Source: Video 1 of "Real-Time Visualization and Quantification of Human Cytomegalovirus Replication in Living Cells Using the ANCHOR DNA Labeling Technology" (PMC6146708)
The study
The authors built a recombinant human cytomegalovirus (TB40-ANCHOR3) carrying an ANCH3 DNA target sequence and a gene for its binding protein OR3 fused to GFP, and use it to follow infection in living human cells.

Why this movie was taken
It is a long time-lapse of live MRC5 human lung fibroblasts infected at a multiplicity of infection of 1, with no drug. There is a single green channel. Green is OR3-GFP, made only from the viral genome; unbound protein is diffuse, and protein gathered on ANCH3-tagged viral DNA is designed to appear as a spot. Wide-field microscope, 40x objective; one image every 3 h, stated as 16 h to 97 h post-infection. The file has 31 frames, slightly more than the 28 this implies, so exact frame times are uncertain. No clock or scale bar is visible in the first and last frames.

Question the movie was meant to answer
How do the amount and distribution of the green signal, and the cells themselves, change over the course of infection?

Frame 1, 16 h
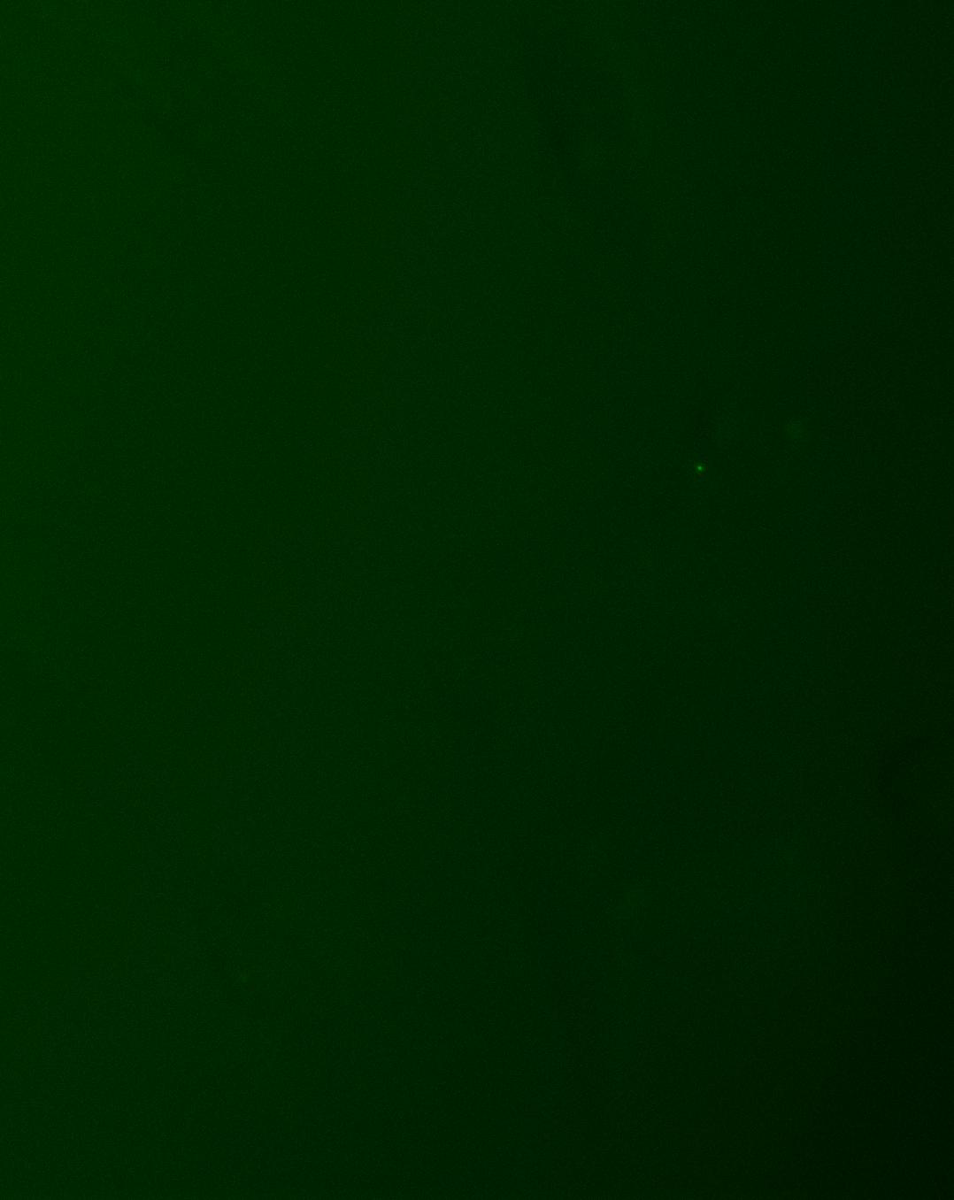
The system is a layer of human lung fibroblasts carrying a slow DNA virus. After entry, cytomegalovirus capsids deliver the linear genome into the nucleus. In other work on fibroblasts, immediate-early and early genes are expressed first, viral DNA synthesis starts at roughly a day, replication compartments then expand in the nucleus, and progeny emerge around three to four days, as the cell enlarges and rounds. Here the virus carries its own reporter. An infected cell makes OR3-GFP only once the viral genome is transcribed, so diffuse signal reports viral gene expression, while protein accumulating on ANCH3 should mark where viral DNA sits. The movie asks when each appears, how the signal grows and spreads, and what becomes of the host cell.

At 16 h the infection is nearly silent by this measure. No nucleus stands out with OR3-GFP even after brightening, and the fibroblasts show only as faint elongated shadows against a smooth haze that is probably medium and uneven illumination. Viral expression is therefore probably still too low to detect, although at this multiplicity roughly a third of cells should have escaped infection anyway. One sharp spot could be OR3-GFP on viral DNA, but with no visible nucleus around it, an autofluorescent particle is just as likely.

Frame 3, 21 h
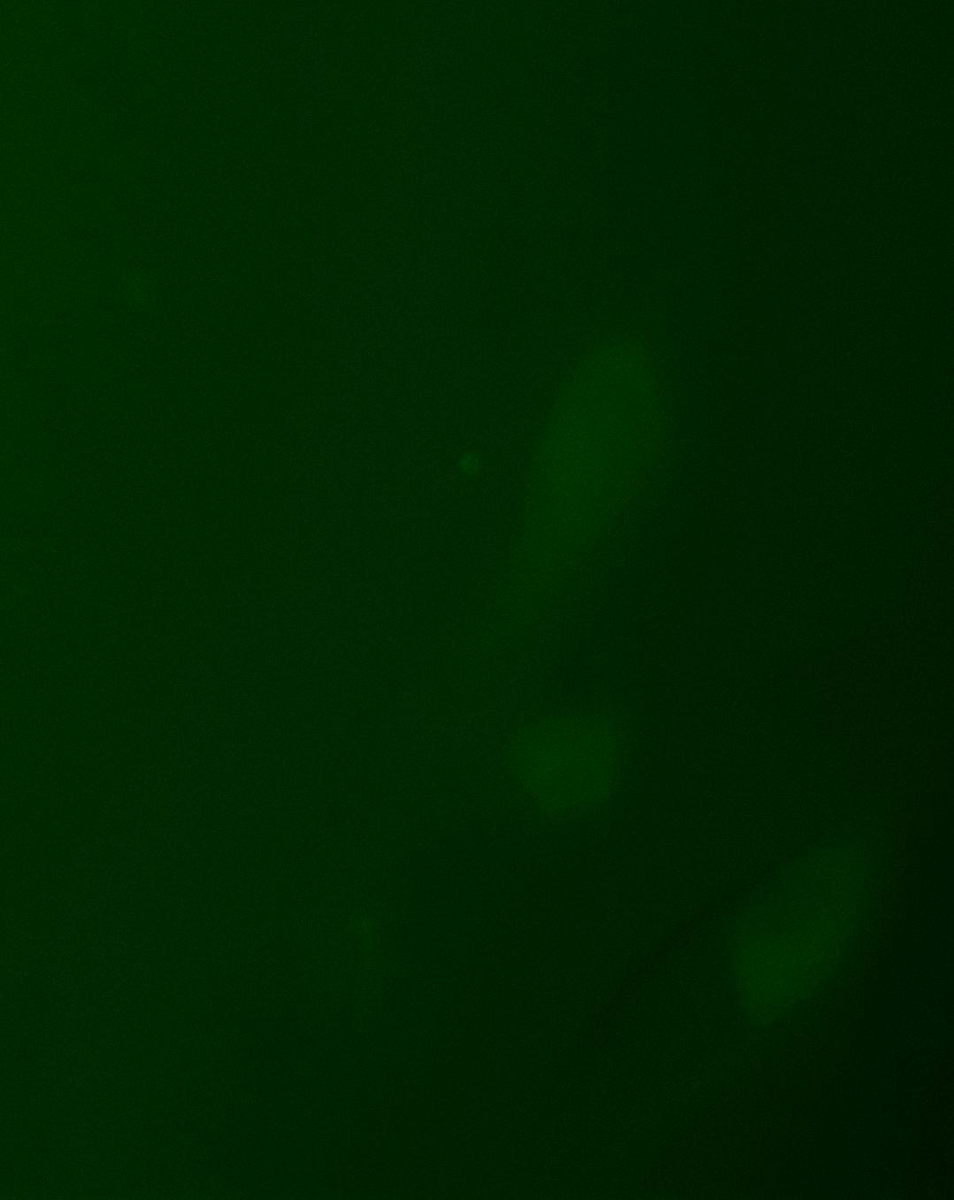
The first infected fibroblasts have switched on viral gene expression strongly enough to see. Two rounded cells carried diffuse OR3-GFP at about 19 h, and now three cells stand out, two of them tapered or elongated and one compact. The signal is still weak and fills broad areas of the cells, as expected of newly made protein that is mostly unbound. No distinct spot shows inside any of them, so viral DNA is probably still too scarce, or too hidden under the free protein and blur, to resolve.

The round shapes may reflect the early contraction that cytomegalovirus causes in fibroblasts, often followed by re-spreading, but mitosis or loose attachment would look similar. Cells shift too far between images to tell whether the rounded ones spread out or others lit up. The small bright body near the tapered cell lies outside it, so it is more likely debris than a viral replication site.

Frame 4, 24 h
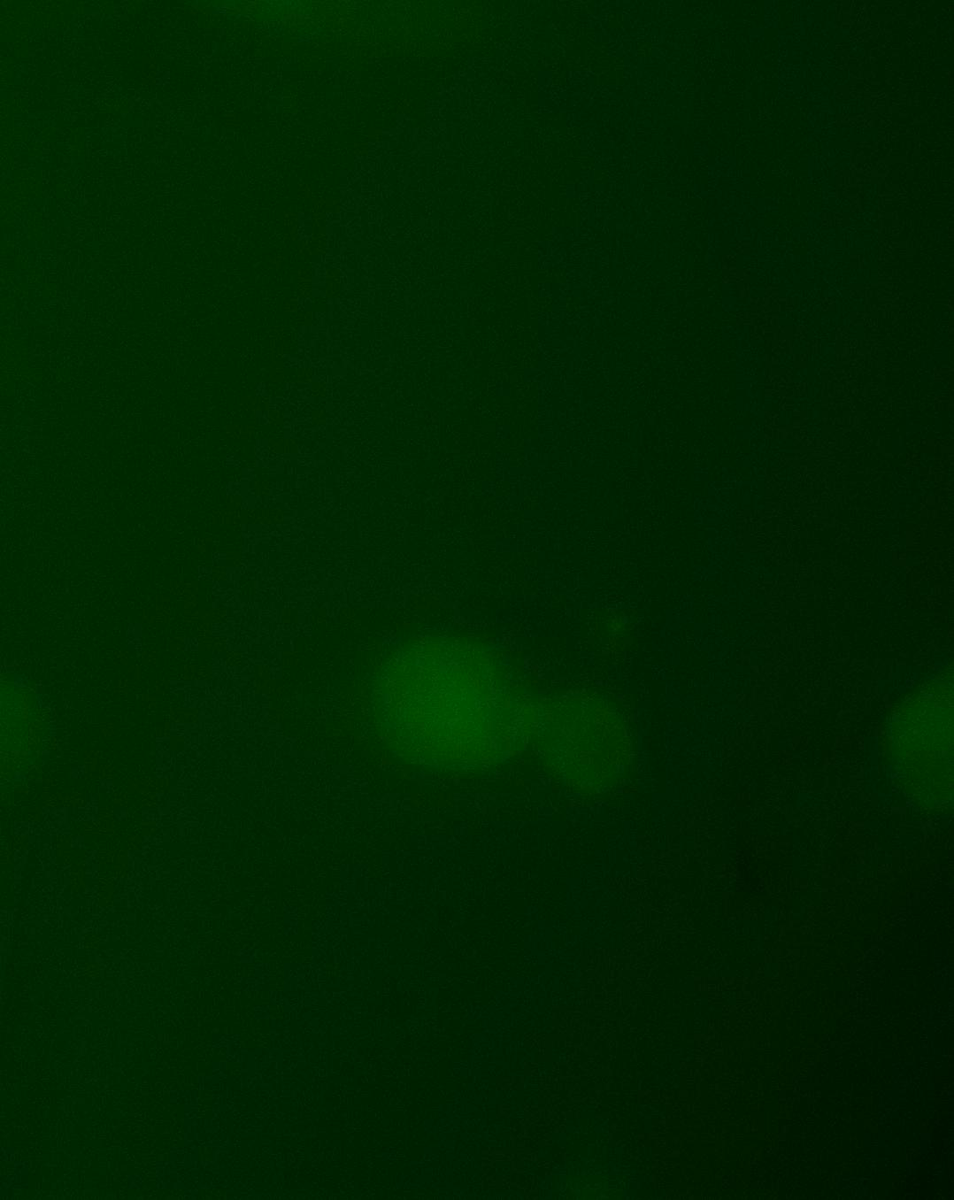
Viral gene expression is probably rising, because OR3-GFP now shows in the infected fibroblasts without brightening. Two touching round cells carry it, one clearly brighter than the other, and parts of others enter at the edges. The unequal signal would fit cells that received different numbers of genomes or started transcribing at different times. Some of the gain may only be geometry, since a rounded cell packs more protein into the light path of a wide-field microscope.

The signal still fills each body smoothly, with no distinct spot. Viral DNA synthesis is expected to begin around now, but any early replication site would be easily lost in free OR3-GFP and blur.

The tapered cells of 21 h are not recognisable here, so these may be the same cells contracted or different ones. Viral contraction or poor attachment could explain the rounding. The touching pair could be neighbours or recent daughters, though cytomegalovirus usually blocks division.

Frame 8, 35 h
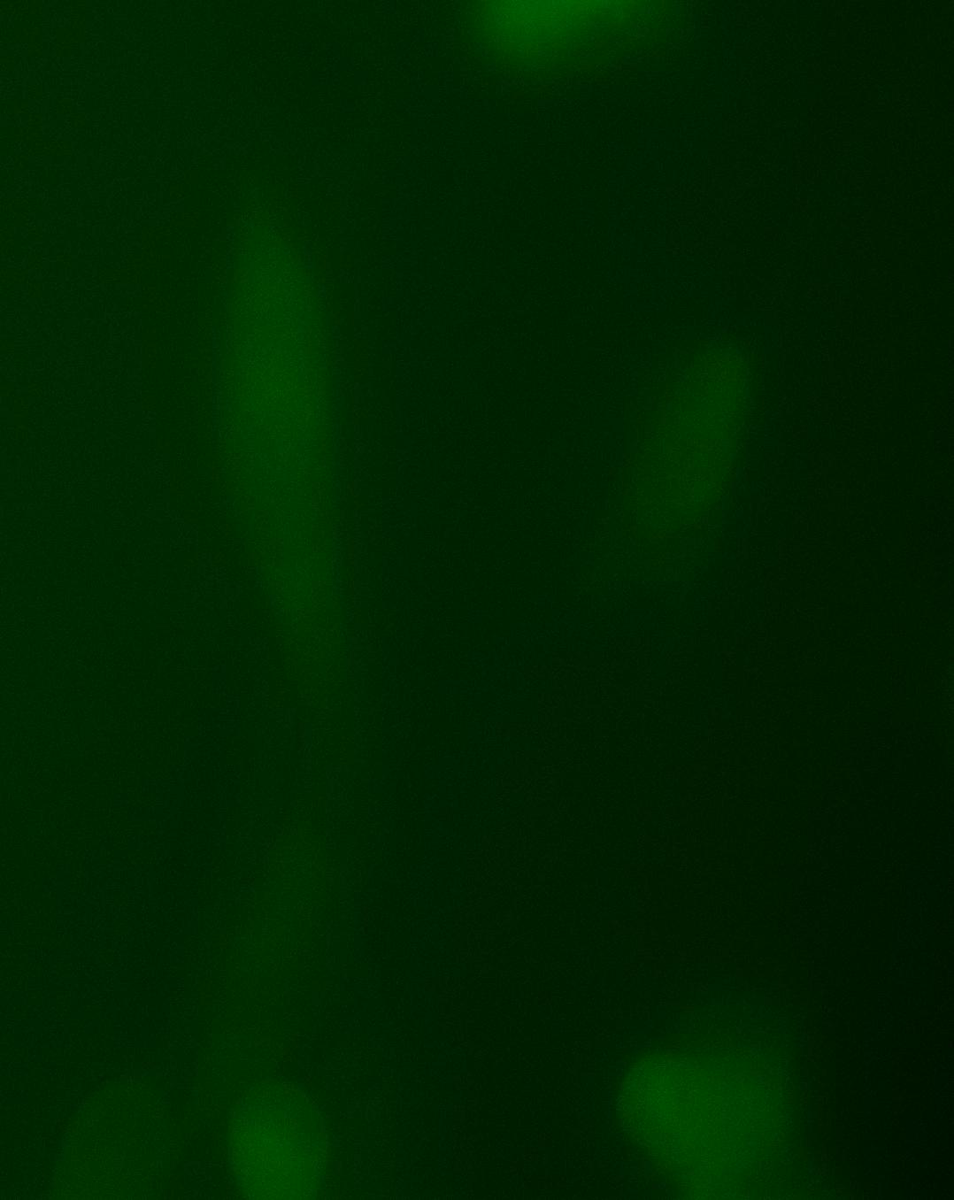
Infected fibroblasts keep making OR3-GFP, and at least one that was compact is now elongated. What is probably the same cell was a bright, blunt body at 30 h, a spindle by 32 h, and longer and dimmer by 35 h. Flattening would thin the protein in the light path, so the dimming need not mean that expression fell. This favours the earlier idea that brightness partly follows geometry. Re-spreading after viral contraction would fit, but so would ordinary migration or recovering attachment.

More labelled cells share the view, at unequal intensities, suggesting expression is spreading through the infected population, although cells moving in could add to the count.

The elongated neighbour stays put and now shows a brighter oval within a fainter body, perhaps its nucleus. Some smooth ovals that I called rounded cells may therefore be nuclei in cells with dim cytoplasm. Viral DNA synthesis is expected by now, yet no convincing OR3-GFP spot resolves, so its onset cannot be read here.

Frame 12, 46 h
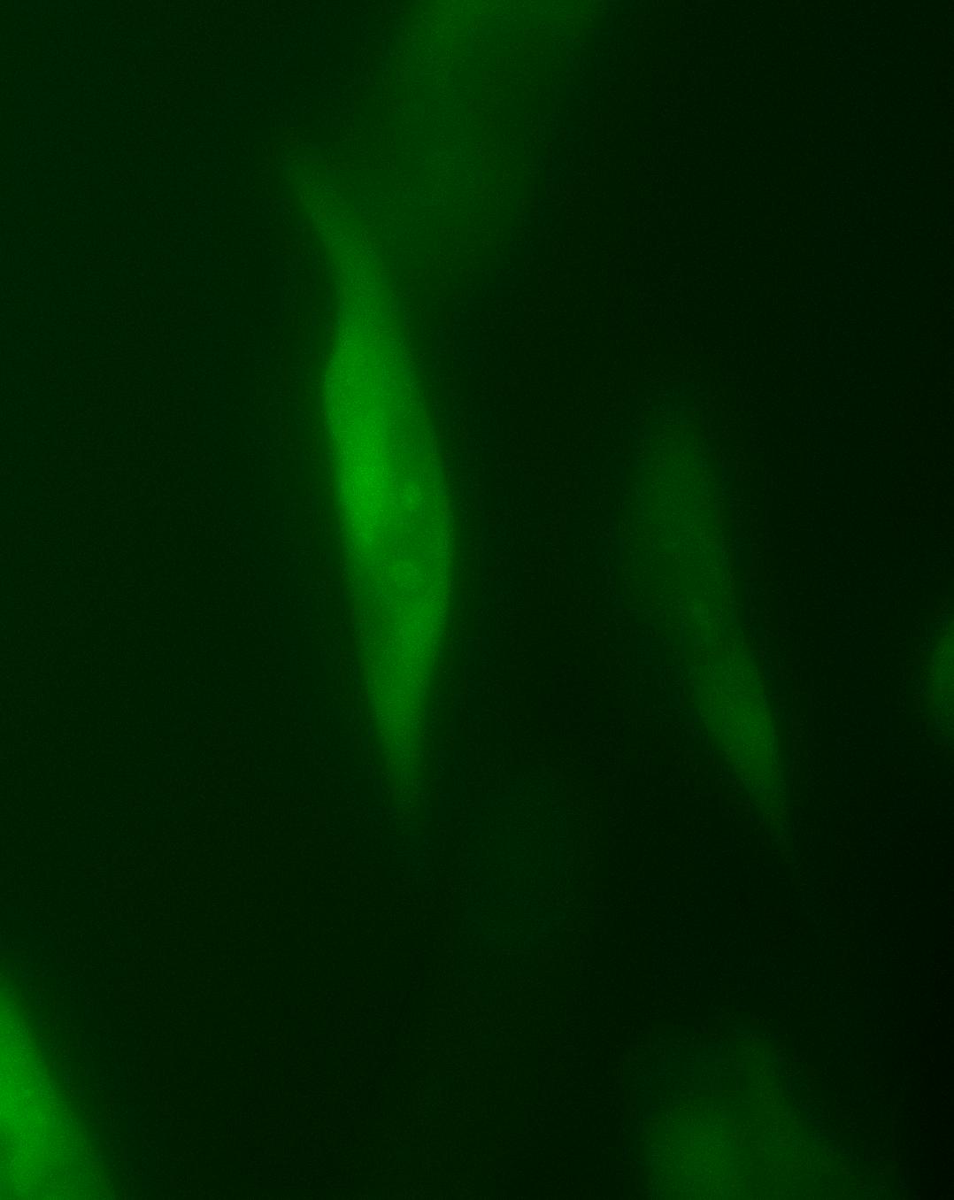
Viral DNA has probably begun to gather into replication compartments, because OR3-GFP now concentrates in two small bodies inside the central fibroblast. They first show as two faint dots at 40 h, still faint at 43 h, and by 46 h they lie closer together in a dimmer zone, likely the nucleus, flanked by brighter cytoplasm. OR3-GFP on replicating ANCH3 genomes would explain them; synthesis may have begun earlier, below detection. The lower body looks ring-like. In other work viral DNA is made at the periphery of compartments [PMC4999551], which would give a rim, though slight defocus would too, and nucleoli remain an alternative.

The cell's total OR3-GFP more than doubles from 40 to 46 h while its outline grows by less than a fifth. Summing over the whole cell largely cancels thickness, so viral expression is rising rather than the cell merely contracting.

Its dimmer neighbour stretches from an oval into a spindle and also carries faint dots from 40 h, so it probably begins this stage at about the same time, at a lower level of expression. That stretching, and the central cell's dim nuclear zone, weaken my guess that the bright ovals were nuclei.

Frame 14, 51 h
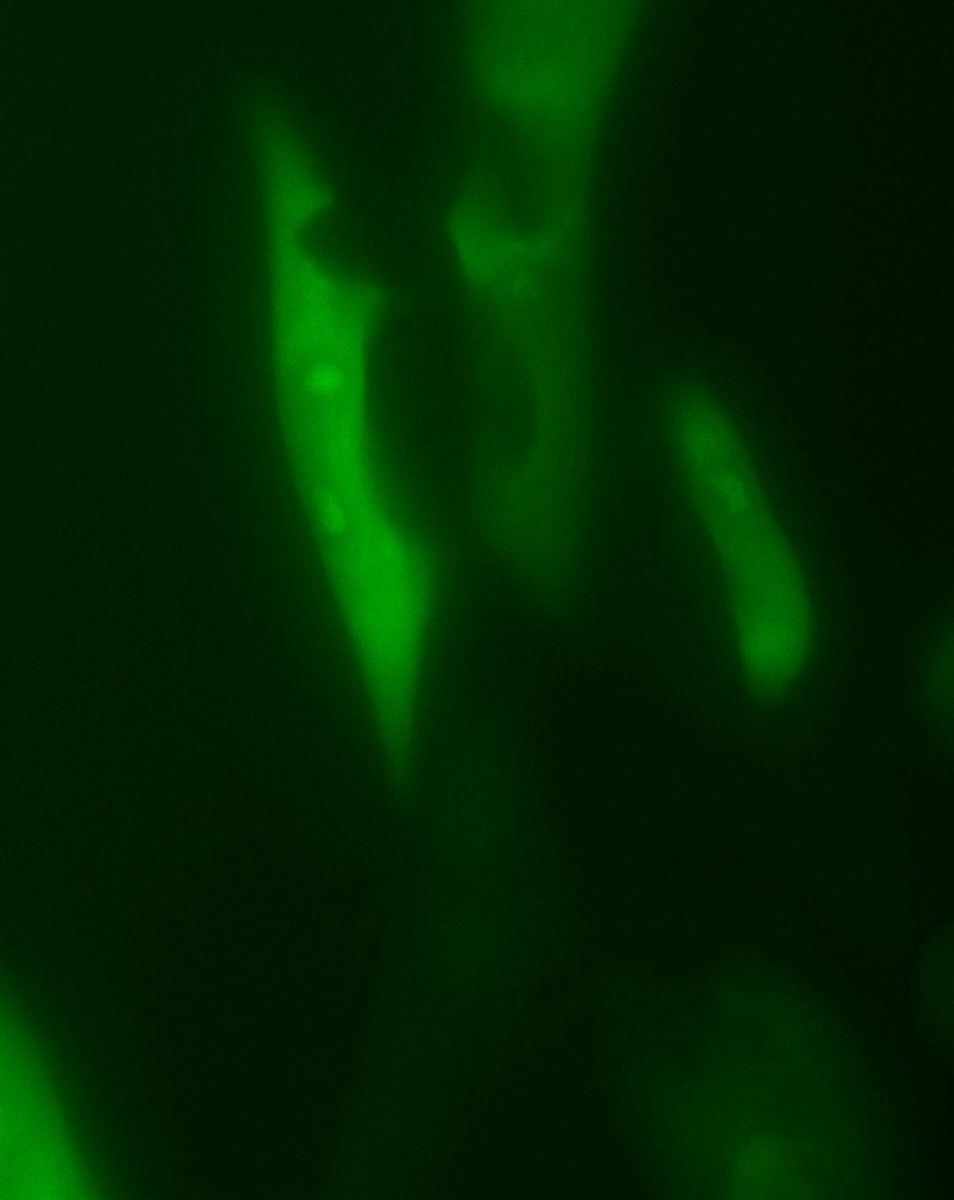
Viral replication compartments are probably persisting rather than growing. The two OR3-GFP bodies in the central fibroblast stand out more by 51 h, one a bright oval and the other still partly ring-like and longer, but neither is clearly larger than at 46 h. Their persistence argues against a passing focus artefact, though not against nucleoli. In other fibroblasts the viral polymerase factor UL44 still sits in small foci at 48 h and fills larger compartments by 72 h [PMC1185570], which would fit. The bodies move apart between 48 and 51 h as the cell narrows, so the nucleus may be stretching, but no nuclear marker confirms this.

The right-hand neighbour's faint dots have become a distinct body at 48 h and an irregular, brighter one by 51 h. The cell also becomes shorter and blunter, reversing its earlier stretching, but its total OR3-GFP rises by more than half since 46 h, so most of its gain is probably new expression rather than thickness.

The central cell widens at 48 h, then loses that flank, and a dimmer fibroblast beside it extends alongside. Both have scooped edges at 51 h, probably from retraction between adhesions or displacement by unlabelled cells.

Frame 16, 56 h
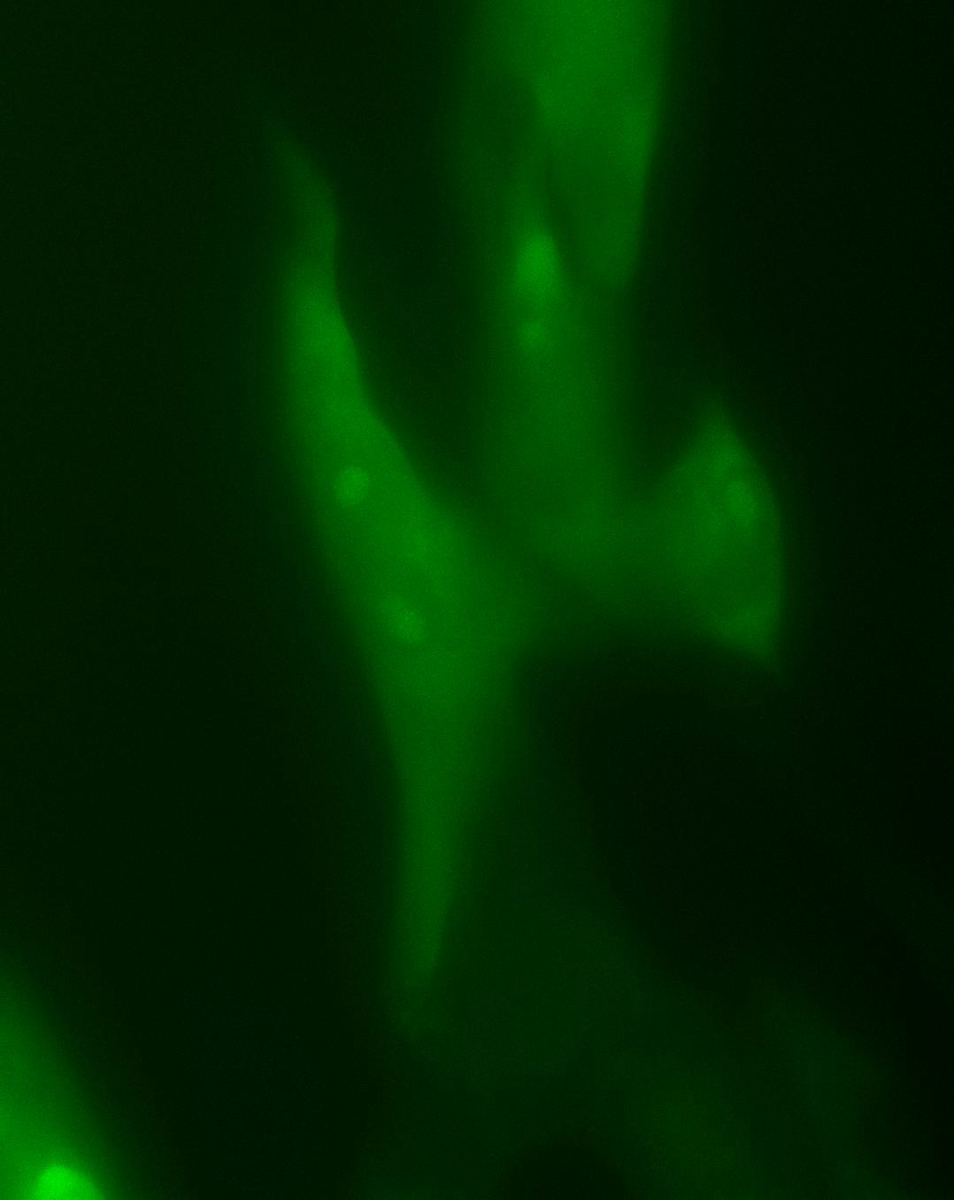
Infected fibroblasts are re-spreading while their probable replication compartments stay in place. The central cell's two OR3-GFP bodies keep nearly the same spacing as the cell broadens, then extends a long tail by 56 h. Moving together through that remodelling, they are probably held in one nucleus. They change little to 54 h, then look rounder and perhaps a third or more larger at 56 h, a first hint of growth that sharper focus could also give. The cell dims as it spreads, probably because its protein lies thinner in the light path.

The right-hand cell shortens and brightens, then fans out sideways; its body now looks ring-like. The dim middle fibroblast shows a small distinct body beside a brighter patch that is probably a thick part of the cell, so a third cell has probably reached this stage. Nucleoli remain possible.

The three cells now meet without clear borders, but unequal OR3-GFP levels favour contact or overlap over fusion. The scooped edges have smoothed out, so that retraction or displacement was reversible. An intense body at the lower edge could be a compartment or a thick, rounded cell part.

